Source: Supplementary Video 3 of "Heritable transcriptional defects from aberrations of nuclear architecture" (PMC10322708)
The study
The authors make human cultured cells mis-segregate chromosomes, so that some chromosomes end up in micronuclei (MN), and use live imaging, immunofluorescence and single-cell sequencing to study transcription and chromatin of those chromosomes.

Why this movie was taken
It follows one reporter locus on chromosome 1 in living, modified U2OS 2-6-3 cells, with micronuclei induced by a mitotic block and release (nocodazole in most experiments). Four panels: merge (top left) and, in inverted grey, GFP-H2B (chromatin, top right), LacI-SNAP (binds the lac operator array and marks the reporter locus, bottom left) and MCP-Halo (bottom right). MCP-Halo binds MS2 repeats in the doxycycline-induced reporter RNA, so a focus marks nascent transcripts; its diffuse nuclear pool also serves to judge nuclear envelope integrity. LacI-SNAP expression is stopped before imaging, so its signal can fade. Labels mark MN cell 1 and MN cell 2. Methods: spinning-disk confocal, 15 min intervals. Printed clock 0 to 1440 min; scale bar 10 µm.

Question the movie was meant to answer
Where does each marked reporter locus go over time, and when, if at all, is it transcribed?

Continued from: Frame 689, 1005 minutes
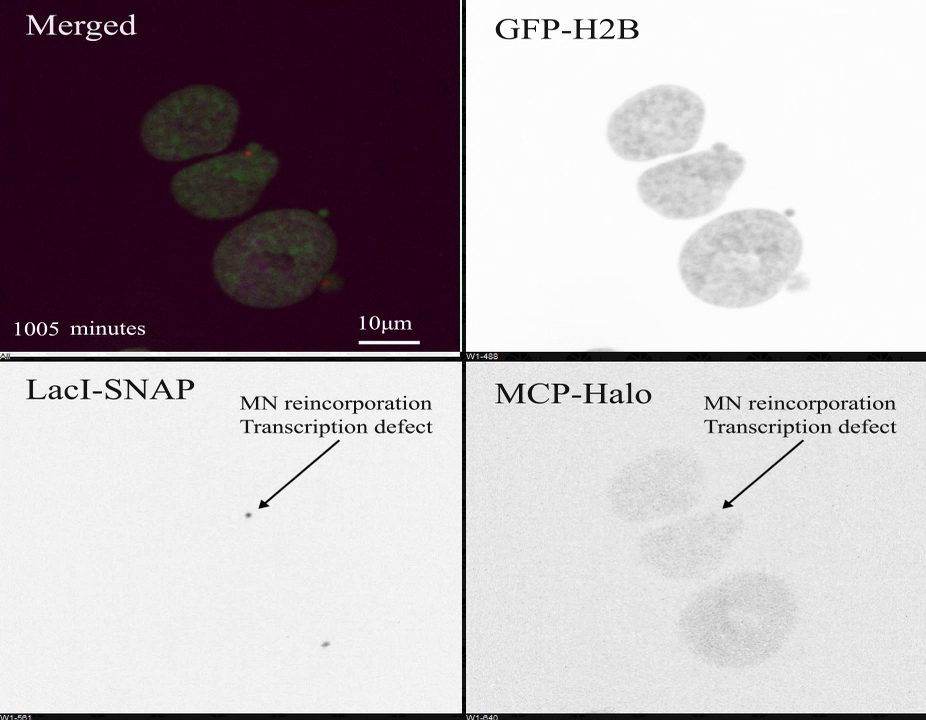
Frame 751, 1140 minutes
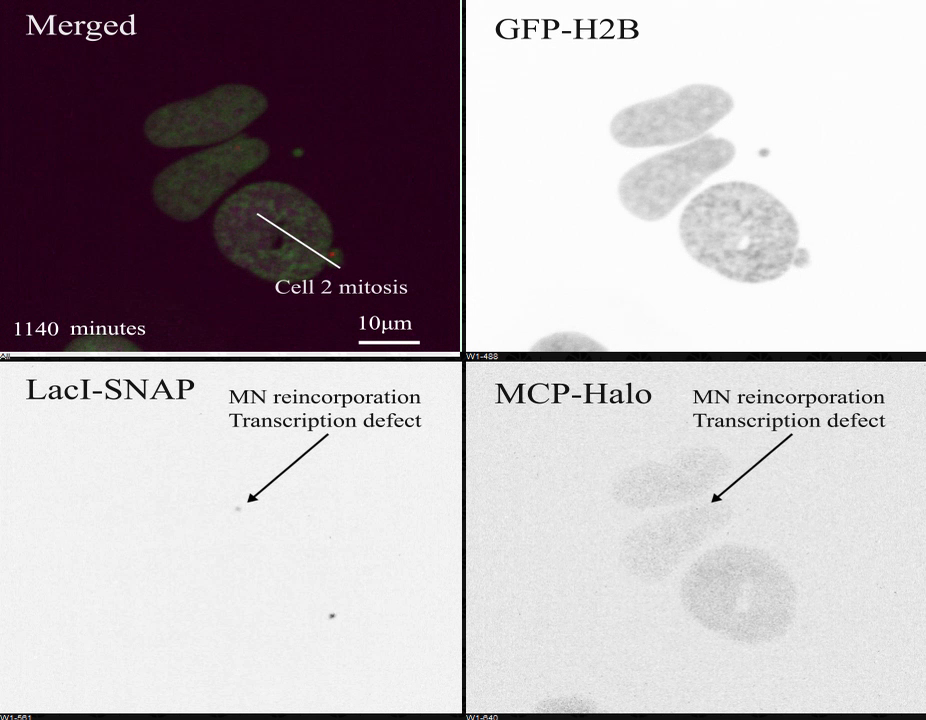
Cell 2 is entering mitosis, giving its micronuclear locus a route back to a main nucleus. Nucleus 2 keeps an interphase texture through 1110 minutes, then its H2B coarsens into threads by 1125, consistent with prophase condensation; the picture at 1140 is still that exposure. MCP-Halo is confined to the nucleus and excluded from what is probably a nucleolus, so its envelope has not yet opened. The ruptured micronucleus beside it keeps LacI without MCP; its density varies too much between frames to tell whether it is condensing too.

In cell 1's daughter, the bud flattens and is no longer distinct by 1110 minutes, while LacI now lies inside the nuclear margin. This strengthens incorporation, though overlap remains possible. LacI fades, probably through label loss. About 165 minutes after the daughter chromosome sets were first seen, no sustained MCP focus has formed; MCP near LacI rises to about twice the nuclear average in single exposures around 1065 and 1110, too isolated to call firing. The locus is therefore slow or defective in returning to activity.

The unmarked micronucleus leaves nucleus 2's edge, so its ownership is again uncertain.

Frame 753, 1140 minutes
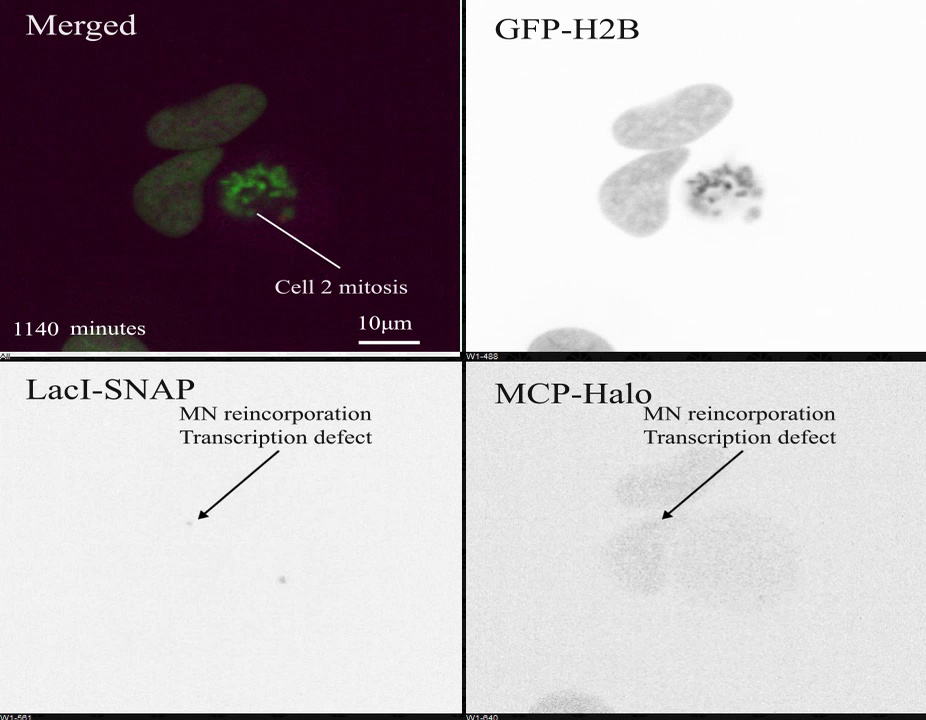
Cell 2 breaks down its nuclear envelope and enters prometaphase within one 15-minute imaging step, so cytoplasm and spindle can now reach its chromosomes. H2B resolves into separate dense rods in an irregular ring, while MCP-Halo spreads well beyond them through the cell.

The micronuclear chromatin keeps its LacI spot at the edge of the chromosome cluster but has not joined it. In other work, about three quarters of chromatids from micronuclei fail to align (PMC6051344). It is paler and smoother than the rods, suggesting poor or delayed condensation, perhaps because the ruptured micronucleus lacked replication or condensation factors; defocus could contribute. No MCP focus appears there, but mitosis normally suppresses transcription, so this says nothing new about the defect. The unmarked micronucleus is no longer distinct, perhaps among the chromosomes or out of focus.

In cell 1's daughter, LacI moves with the reshaping nucleus and stays inside its margin, further supporting incorporation. MCP at that spot is now about twice the nuclear average and the highest in the nucleus, so the locus may be starting to fire weakly, though one exposure cannot settle it.

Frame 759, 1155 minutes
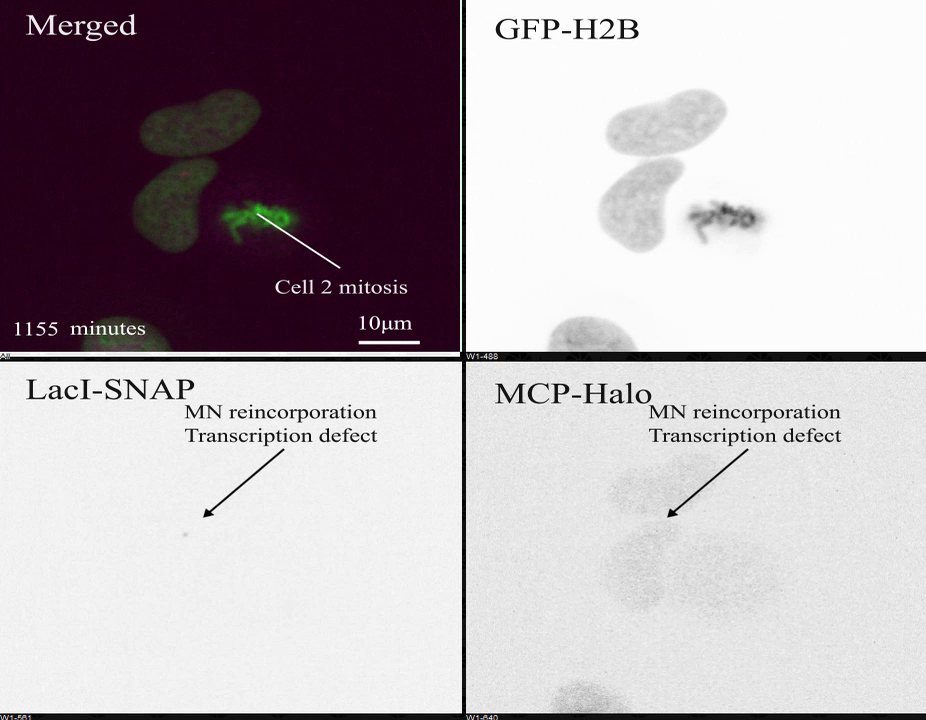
Cell 2's spindle gathers its chromosomes toward the equator, moving the cell from prometaphase to late prometaphase or metaphase. Within about 15 minutes the open ring of rods becomes a compact band, as expected when kinetochores attach to microtubules and motors draw chromosomes to the midplane. One rod still projects from the band, so alignment may be incomplete. MCP-Halo remains diffuse in a smaller, rounder area, fitting mitotic rounding and an open envelope.

The micronuclear chromatin and its LacI spot disappear from the edge of the chromosomes. LacI persists in cell 1's daughter, so general fading is an unlikely cause. The chromatin has probably left the focal plane, whether captured by the spindle or merely displaced; joining the plate is not shown.

In that daughter, LacI lies more clearly inside the nucleus, supporting incorporation. MCP at LacI again reaches about twice the nuclear average, the highest in that nucleus, as in the previous exposure. About 195 minutes after the daughter chromosome sets were first seen, the locus is probably beginning to fire, late and weakly.

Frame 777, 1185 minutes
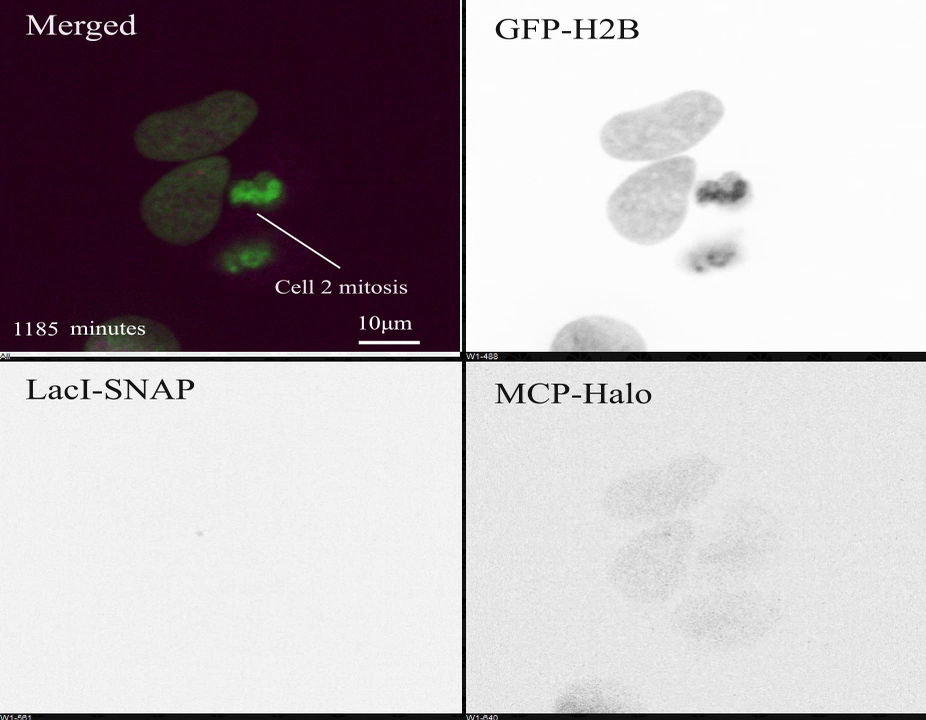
Cell 2 completes alignment and separates its sister chromatids, so its micronuclear locus may now be entering a daughter nucleus. A tight metaphase plate at 1170 minutes gives way by 1185 to two dense H2B masses about 12 µm apart, as expected once the checkpoint is satisfied and separase cuts cohesin. MCP-Halo splits into two areas, fitting cytokinesis, but is not concentrated in the chromatin, so import has probably not resumed.

At 1170, a pale H2B body sits about 5 µm off the plate, toward one pole. By 1185 the upper chromosome set has reached that place and carries a paler lobe there. This body is probably micronuclear chromatin that never aligned and was met by the arriving chromosomes. Without LacI, it could be the marked or unmarked micronucleus, and overlap could mimic joining.

In cell 1's daughter, a small MCP focus now coincides with LacI at about three times the nuclear average, well above anything else in that nucleus. LacI was stronger earlier without any such signal, so spill-over from that label cannot explain it. The returned locus is therefore probably making some reporter RNA, about 225 minutes after the daughter chromosome sets were first seen.

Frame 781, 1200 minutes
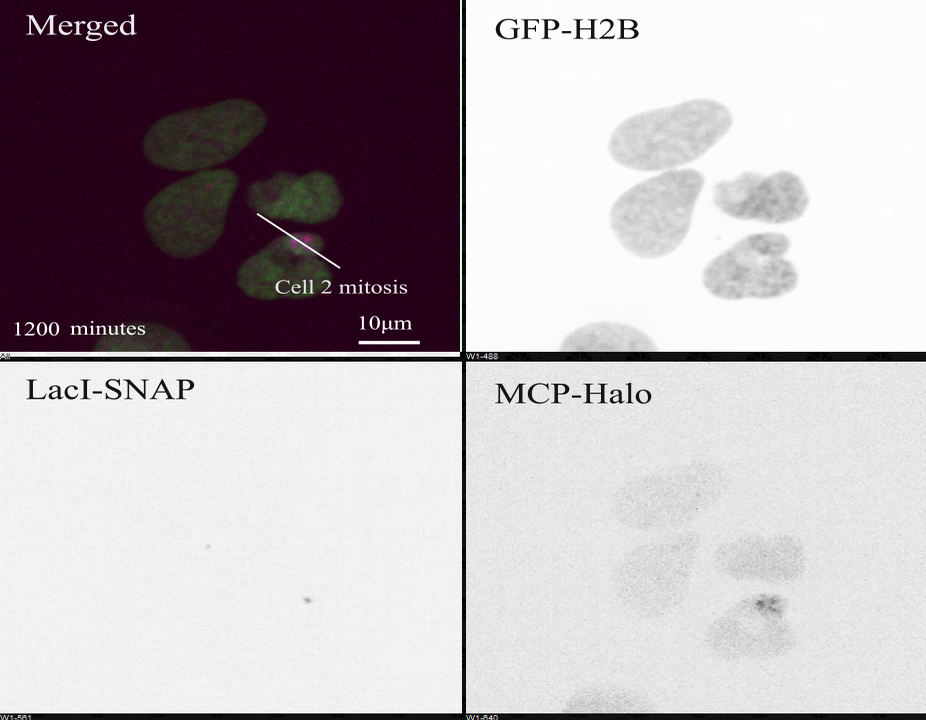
Cell 2 exits mitosis and its marked locus resumes firing strongly, unlike cell 1's. Within about 15 minutes of chromosome separation, both daughters decondense their chromatin and regain nuclear MCP-Halo, so their envelopes have closed and import has resumed.

The lower daughter carries LacI in a small, H2B-dense lobe, where patchy MCP rises well above the rest of the nucleus. Co-localised LacI and MCP indicate new reporter RNA, probably at the gene and spreading nearby. The pool measures about 4.6 by 3.6 µm, close to the size it had in the micronucleus before rupture, so the lobe may briefly act as a compartment of its own. Rupture therefore did not permanently silence this copy; its longer active period and later rupture may have left less damage. Whether the lobe is incorporated or is a new micronucleus against the nucleus is unclear.

The upper daughter shows no LacI, so the pale body that met its chromosomes at 1185 was probably not the marked micronucleus.

In cell 1's daughter, MCP at LacI falls back to about twice the nuclear average but is still the highest in that nucleus. Its locus probably fires weakly and unevenly rather than being fully silent.

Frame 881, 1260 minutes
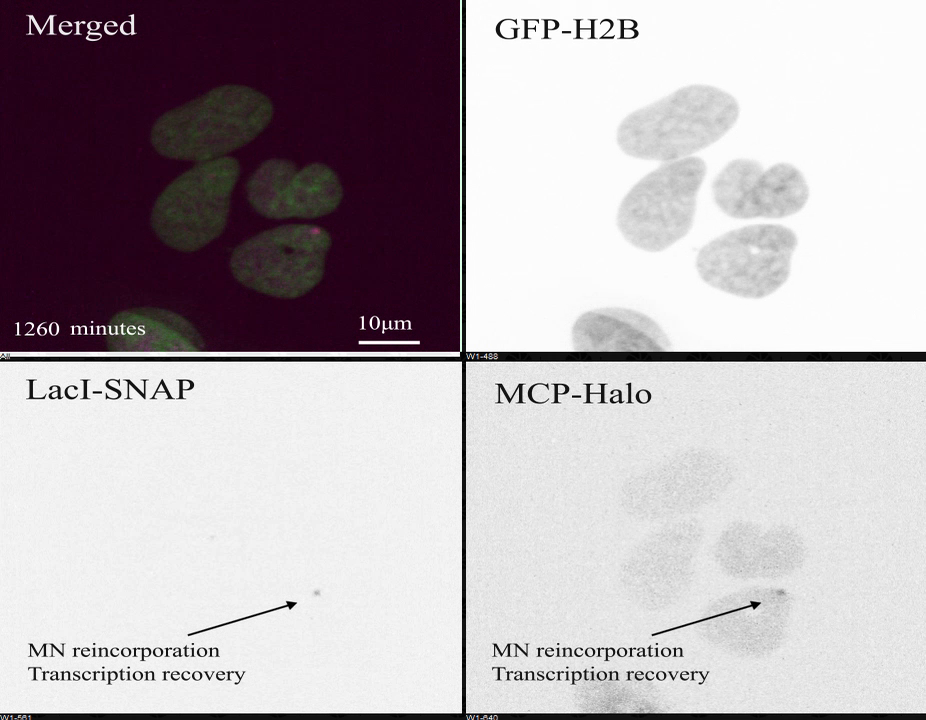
Cell 2's marked locus settles into its daughter's main nucleus and keeps a transcription site there, while the large RNA pool disappears quickly. The lobe and its patchy MCP-Halo pool belong to a single exposure, held on screen through most of the 1200–1215 display. In the next exposure, 15 minutes later, the pool is already gone, leaving one focus about 1 µm wide at LacI, which then stays. The lobe's border softens over the same steps, and by 1245 its H2B is continuous with a smoother nucleus, as expected when chromatin decondenses within a shared envelope. This favours incorporation over a new micronucleus pressed alongside, and agrees with the authors' label. Earlier transcripts probably mixed into the nucleus or decayed, leaving nascent RNA at the gene. A brief early burst, or release of RNA from a semi-closed lobe as it merged, could explain the sharp loss.

In cell 1's daughter, LacI is barely visible, but MCP at it stays two to three times the nuclear average and is the highest in that nucleus throughout. About 285 minutes after the daughter chromosome sets were first seen, this locus keeps firing weakly, so its defect is partial.

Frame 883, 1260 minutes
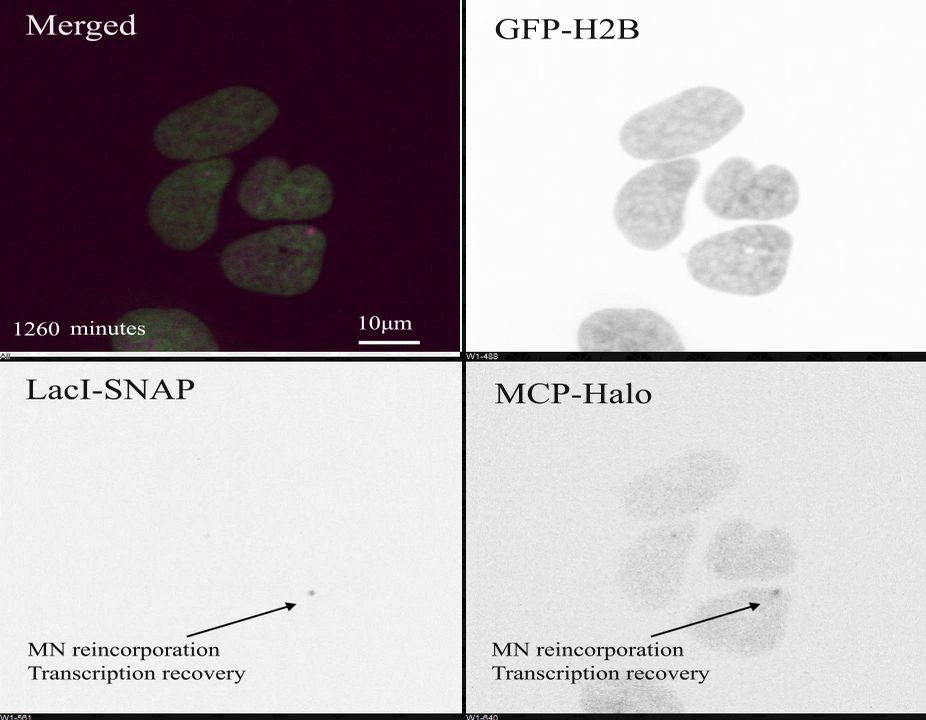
Cell 2's reporter locus keeps firing from inside its daughter's main nucleus. MCP-Halo and LacI still coincide in one compact focus about as strong as 15 minutes before, so new transcripts are probably still being made at the gene. The focus keeps its place near the nuclear margin while the nucleus changes shape, and H2B shows no border around it, so incorporation still looks more likely than a micronucleus pressed alongside.

In cell 1's daughter, a small MCP focus sits on the fading LacI spot at about three times the nuclear average, roughly half as strong above its surroundings as cell 2's. It lies exactly at the locus and stands above every other place in that nucleus, and weaker signal was there in the preceding exposures, so noise is an unlikely cause. That copy is probably transcribed too, at a lower and more variable level. At this moment the two returned loci differ in degree rather than as on and off, which fits an inherited defect that limits firing.

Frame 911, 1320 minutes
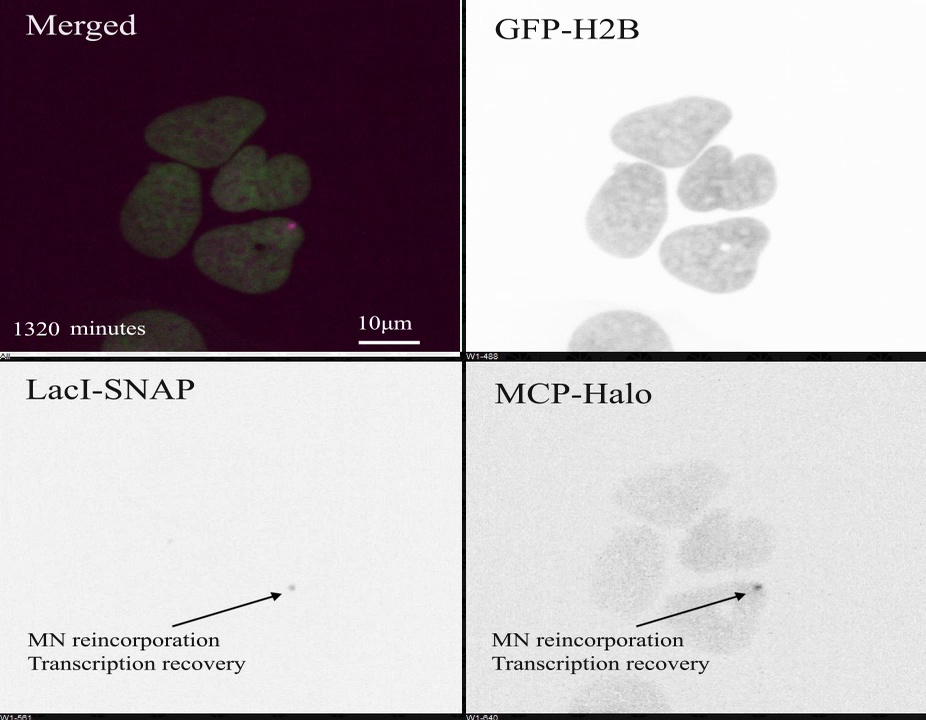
Cell 2's reporter locus keeps firing in its daughter's main nucleus, probably with rising output. MCP-Halo at the locus is modest around 1275 minutes, then rises between two- and threefold to a slightly elongated focus by 1320. LacI at the same spot does not rise, so signal carried over from that label cannot explain the change; more nascent RNA at the gene, from more frequent initiation or a burst, fits better, though a focal shift could contribute. The locus lies in a corner of the nucleus that becomes more pronounced as the nucleus reshapes, but H2B remains continuous there, still favouring incorporation.

In cell 1's daughter, the small MCP focus persists at LacI through 1275–1305 minutes at close to three times the nuclear average, then falls to about twice by 1320. This is weak firing sustained for an hour or more rather than isolated specks. It begins to fade just as cell 2's output climbs, so the gap between the two copies widens. About 360 minutes after the daughter chromosome sets were first seen, the pattern fits an inherited defect that limits rather than abolishes firing.

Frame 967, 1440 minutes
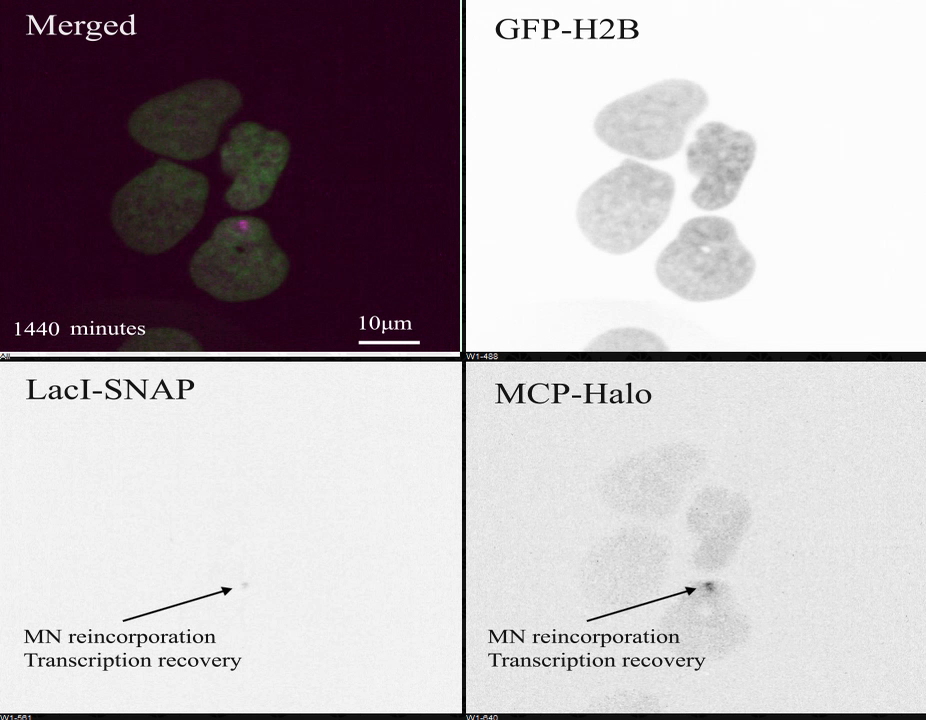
Cell 2's reporter locus keeps firing, about 225 minutes after the daughters were first seen. MCP-Halo at the gene strengthens further, then becomes patchy across 2–3 µm in the exposure first shown at 1425 minutes and still on screen at 1440, with LacI faint. Transcripts probably collect around an active gene, though decondensation of the array could also spread the signal. The nucleus turns and reshapes, leaving the locus in a dome facing a neighbouring nucleus. The dome's denser H2B and narrowed base could mark a persistent territory of the returned chromosome or mechanical deformation; with no H2B border, incorporation still looks likelier.

That neighbour, probably cell 2's other daughter, becomes constricted with coarser chromatin. So soon after division, squeezing or stress is more plausible than mitotic entry.

Cell 1's returned locus loses its small focus: MCP there stays slightly above the nuclear average but is mostly no longer distinct, although fading label could hide weak bursts. This locus was only weakly active before rupture and then stayed ruptured longer, so either history could underlie its defect. These two cells show that reincorporation can permit strong recovery without guaranteeing it.

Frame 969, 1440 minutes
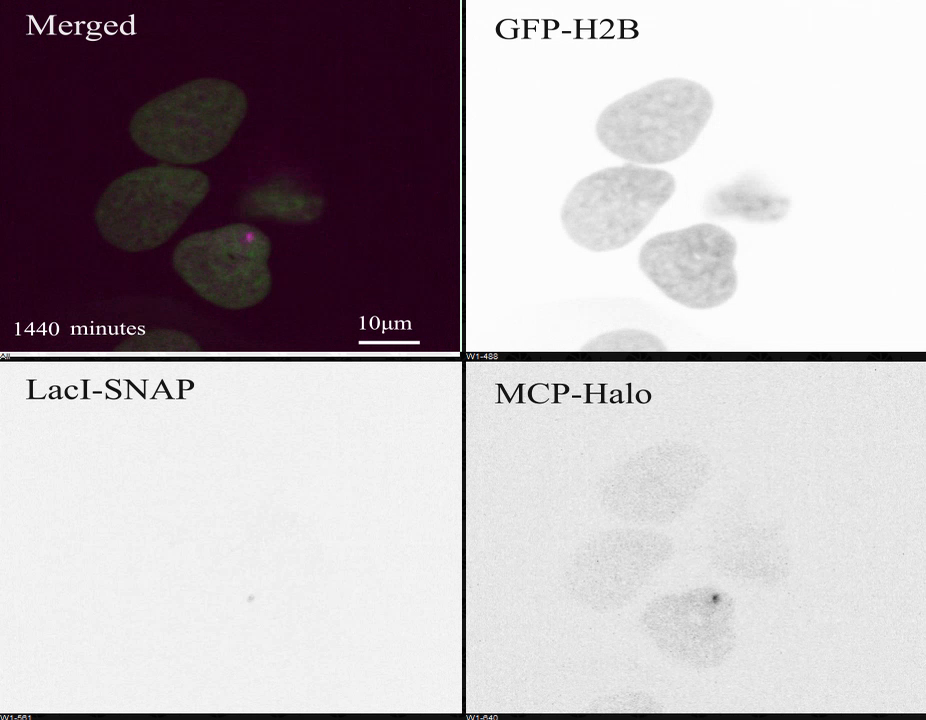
Cell 2's reporter locus is still firing in its daughter's main nucleus, with its RNA signal gathered back into one compact site. The patchy MCP-Halo becomes a dense focus about 1 µm wide over the faint LacI spot, so nascent transcripts probably remain at the gene while RNA around it disperses or decays. A rotated array or focal shift could also narrow the signal, so output need not have changed. The dome relaxes into a broad shoulder with continuous H2B, favouring mechanical deformation over the persistent territory I suggested, and further supporting incorporation.

The probable sister nucleus moves away and becomes blurred and irregular, probably lifting or tilting out of the focal plane as its cell partly detaches. Rounding or stress is possible, but no distinct condensed chromosomes or fragments show mitosis or death.

Cell 1's daughter still contains diffuse MCP without a focus. Its LacI is no longer visible, so its locus cannot be located and weak firing cannot be excluded.

